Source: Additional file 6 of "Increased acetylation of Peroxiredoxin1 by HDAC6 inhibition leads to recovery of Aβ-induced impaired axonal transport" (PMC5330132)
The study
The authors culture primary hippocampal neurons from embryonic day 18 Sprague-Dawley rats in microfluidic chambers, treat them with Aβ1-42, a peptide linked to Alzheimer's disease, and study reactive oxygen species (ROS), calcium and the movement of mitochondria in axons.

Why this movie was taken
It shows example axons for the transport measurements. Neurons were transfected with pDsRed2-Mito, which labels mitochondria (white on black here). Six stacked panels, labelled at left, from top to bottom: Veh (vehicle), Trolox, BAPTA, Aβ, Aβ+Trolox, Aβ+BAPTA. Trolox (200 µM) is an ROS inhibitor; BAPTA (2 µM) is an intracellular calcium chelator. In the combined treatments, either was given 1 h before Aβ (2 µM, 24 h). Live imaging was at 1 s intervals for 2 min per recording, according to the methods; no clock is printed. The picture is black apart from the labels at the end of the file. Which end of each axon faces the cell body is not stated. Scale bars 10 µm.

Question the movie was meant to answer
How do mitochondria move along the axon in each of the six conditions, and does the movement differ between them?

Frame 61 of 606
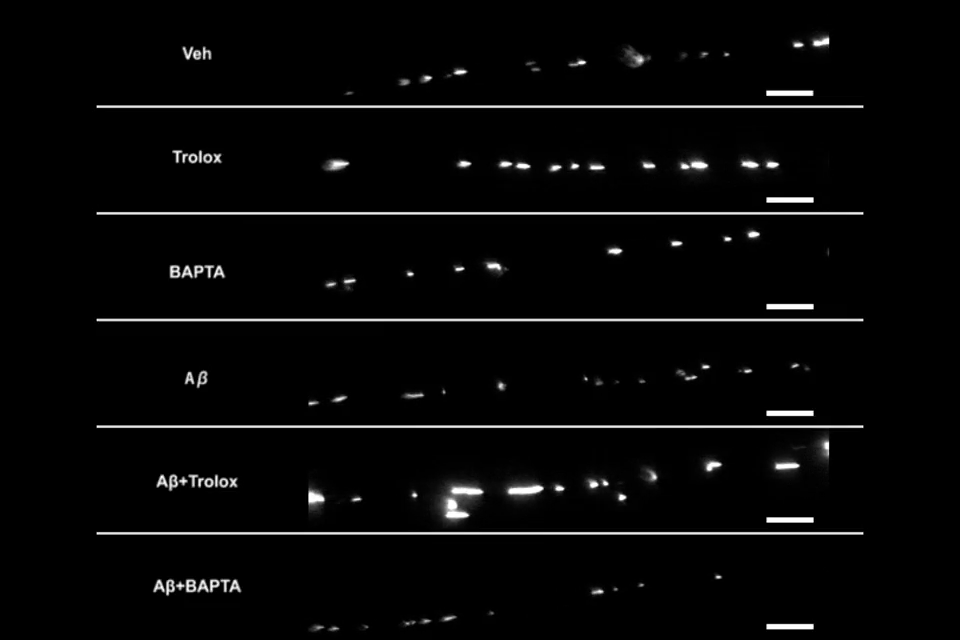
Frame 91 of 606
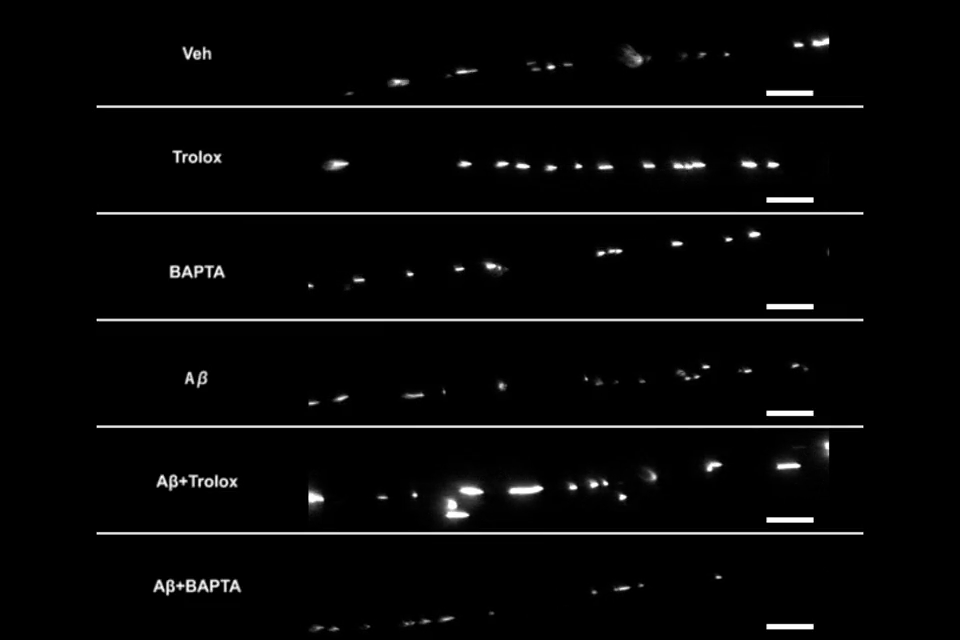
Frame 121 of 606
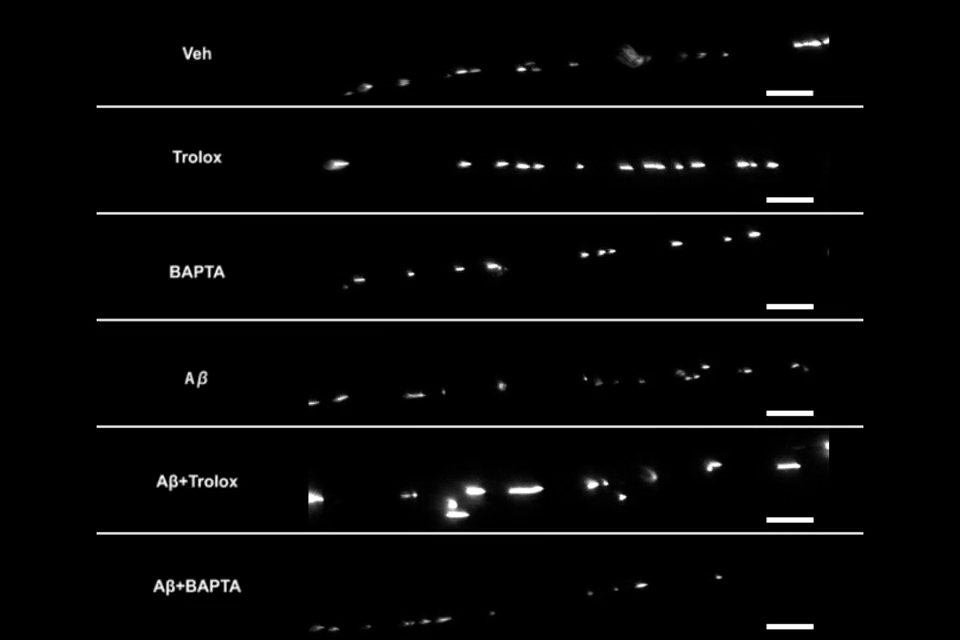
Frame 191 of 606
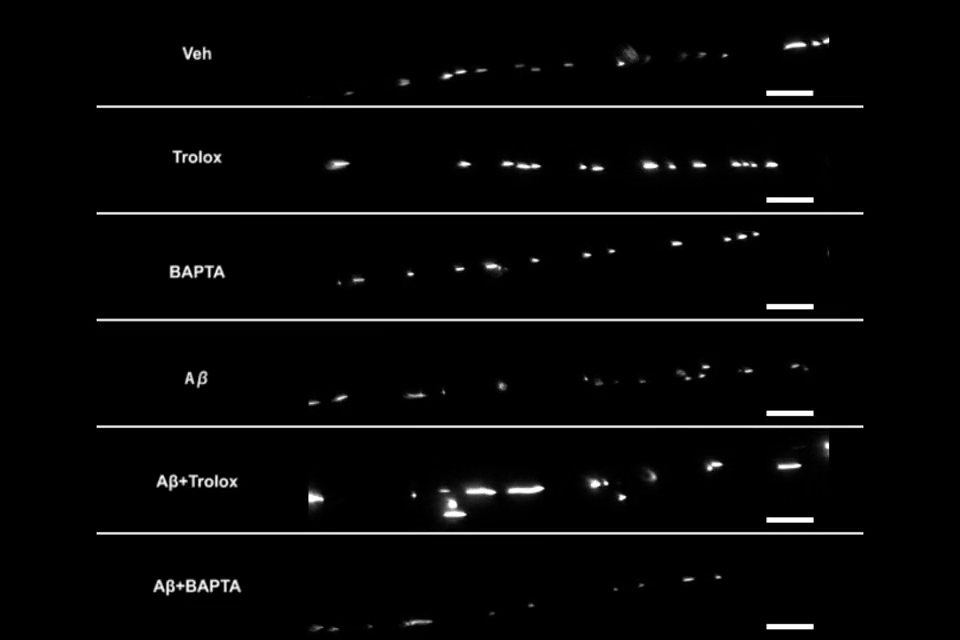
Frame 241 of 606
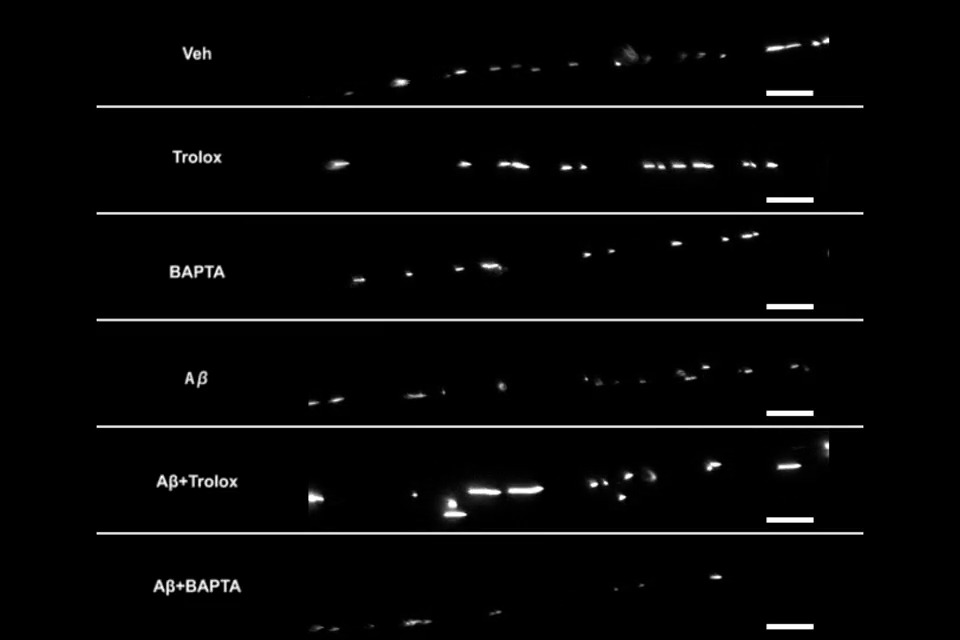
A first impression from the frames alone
The one mobile Aβ mitochondrion repeats a sawtooth: slow creep out, fast snap back from the same place. Seen: this mitochondrion moves out by about 3.5-4 µm over roughly 30 s (about frames 70-225), then returns within a few seconds (frames 225-241) and overshoots its neighbour. After drifting back, it creeps out again over a similar time (about frames 367-535) and snaps back (frames 535-553). Both reversals occur level with the same stationary mitochondrion, about 60 s apart. The notes record the two quick returns separately, but not that the cycle repeats with the same asymmetry, extent and turning point. Inference: a slow motor or cytoskeletal pull may load an elastic tether that fails or recoils at a set extension. Alternatively, a weak motor may be replaced by an opposing one at a local cue. Tethered movement of this kind would mean Aβ arrest is not simple loss of motor force.

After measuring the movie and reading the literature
Amyloid-treated axon: slow stepwise advance, fast runs back
In one axon treated with amyloid-beta, one mitochondrion twice moved out in short jumps separated by long rests and then ran back at ordinary transport speed from almost the same spot, which fits normal start-stop transport with reversals better than an elastic snap-back, although the cause was not tested.

What could not be tested comes first: the movies contain no motor inhibition, no tether disruption and no axon polarity, so the cause is inferred. The claim concerns one mitochondrion in one axon, with two returns.

The first reader described a slow creep and fast snap-back repeated from one place. I tracked the mitochondrion along its curved path. The repeat is real: it reached +4.1 µm and from 46 s ran back 6.7 µm in 6 s, then reached +3.75 µm and from 107 s ran back 4.3 µm in 3 s. Its neighbours stayed still. The turning points differ by 0.17-0.50 µm, depending on the reference mitochondrion used.

The details differ from the description. The outward leg is not a creep. The organelle mostly rested, and moved in steps of up to 0.6-1.3 µm in a second. The asymmetry therefore comes mainly from resting on the way out. The returns also ended at different places, -2.6 and -0.5 µm, the first well past where the outward leg began.

An elastic tether should relax toward a rest point and slow down. The second return instead ran at 1.48, 1.57 and 1.26 µm/s and stopped; it is nearly straight, on four points. The first overshot, which speaks against recoil, but it also slowed, and an exponential fits it better than a line. Recoil is thus disfavoured and not excluded. Return speeds of 1.1-1.4 µm/s are near three leftward runs in other axons, 0.9-1.2 µm/s, although the peak of 2.15 µm/s is higher. I infer a switch to the opposing motor, at about 75%.

One of six panels in the other movie, Prx1-K197R with Aβ, has a mitochondrion that ran left 4.5 µm in 4 s and came back in steps over about 70 s. That is one cycle, without a repeat. Zigzags in Fig. 5c, also in vehicle, and automatic flags in both vehicle panels (unreliable tracker) suggest that reversals are not special to Aβ. No rate by treatment was established.

The source paper prints this zigzag in Fig. 5b (by-eye match), but the passages read discuss only mean velocity. Runs near 1 µm/s with pauses and direction switching are known from PMC5084152, pausing near stationary mitochondria from PMC6579510, and elastic stall and recoil of axonal endosomes from PMC4674899. What is left as new is the similar turning point and recurrent rest positions of one organelle. They hint at a local obstacle, but two events cannot establish it.

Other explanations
1. Elastic tether that loads and recoils (about 10%). For: slow out, fast back, similar maximum reach, and return 1 decelerates. Against: overshoot past the starting place, different end points, nearly straight return 2, and a 20 s hold at +3 µm with no slip back. Not excluded for return 1; return 1 also crosses the neighbour, where the fit is least sure.
2. A fixed obstacle or docking site that promotes pausing and reversal (about 30% as a contributor, compatible with the best explanation). For: similar turning points and recurrent rests. Against: n = 2, no null test was possible, and the off-line neighbour is about 1.7 µm off the track and may lie in another process.
3. Two mitochondria exchanging identity (about 5%). Identity is least sure at about 49-52, 60-65 and 110-113 s, where the spot overlaps the on-line neighbour; one moving spot is seen throughout.
4. Drift, focus or repeated frames (about 1%). The mean of the references moves only about 0.1 µm; single ones drift up to about 0.3 µm slowly, against returns of 4.3-6.7 µm in seconds.

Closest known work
Nearest: PMC5084152 (opened at passages; MitoQuant): axonal mitochondria make steady runs at about 1 µm/s and 'dynamic pauses' with direction switching, attributed to motor tug-of-war. Same: rests, reversals, run speed. Left as new: only that one organelle repeated an asymmetric excursion twice with similar turning points.
PMC6579510 (opened at passages): fast and slow states both ways, temporary reversals, stationary mitochondria as roadblocks. Differs: zebrafish, shorter pauses, no repeat by one organelle described in the passages.
PMC4674899 (opened at passages): light-induced elastic tethering of axonal endosomes, stall then recoil. Same: slow out, fast back. Differs: nanoparticle-loaded endosomes; our returns overshoot.
PMC3425572 (opened at passages): same kind of preparation, Aβ lowers velocity in both directions; no repeated reversal in the passages.
PMC10662051 (abstract in search only): purified opposite motors give runs, pauses and reversals on vesicles.

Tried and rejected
An automatic tracker was run on all 12 panels to count reversals with legs over 2 µm. It recovered the target's first cycle and the K197R event, but lost the target after 52 s and so missed its second cycle. It also gave implausible track numbers (647 in Trolox, 662 in BAPTA) and swaps between neighbours, so its counts are not used as rates. It flagged reversals in 11 of 12 panels, including both Veh panels, which is only a lead. The first K197R track jumped to its neighbour and was discarded. My earlier K197R run length (5.5 µm) was read by eye and is corrected to 4.5 µm. A whole-panel projection hid the target behind the off-line neighbour. Interlacing after frame 500 was suspected but even and odd rows changed equally. The Aβ+Trolox panel was viewed first by mistake.

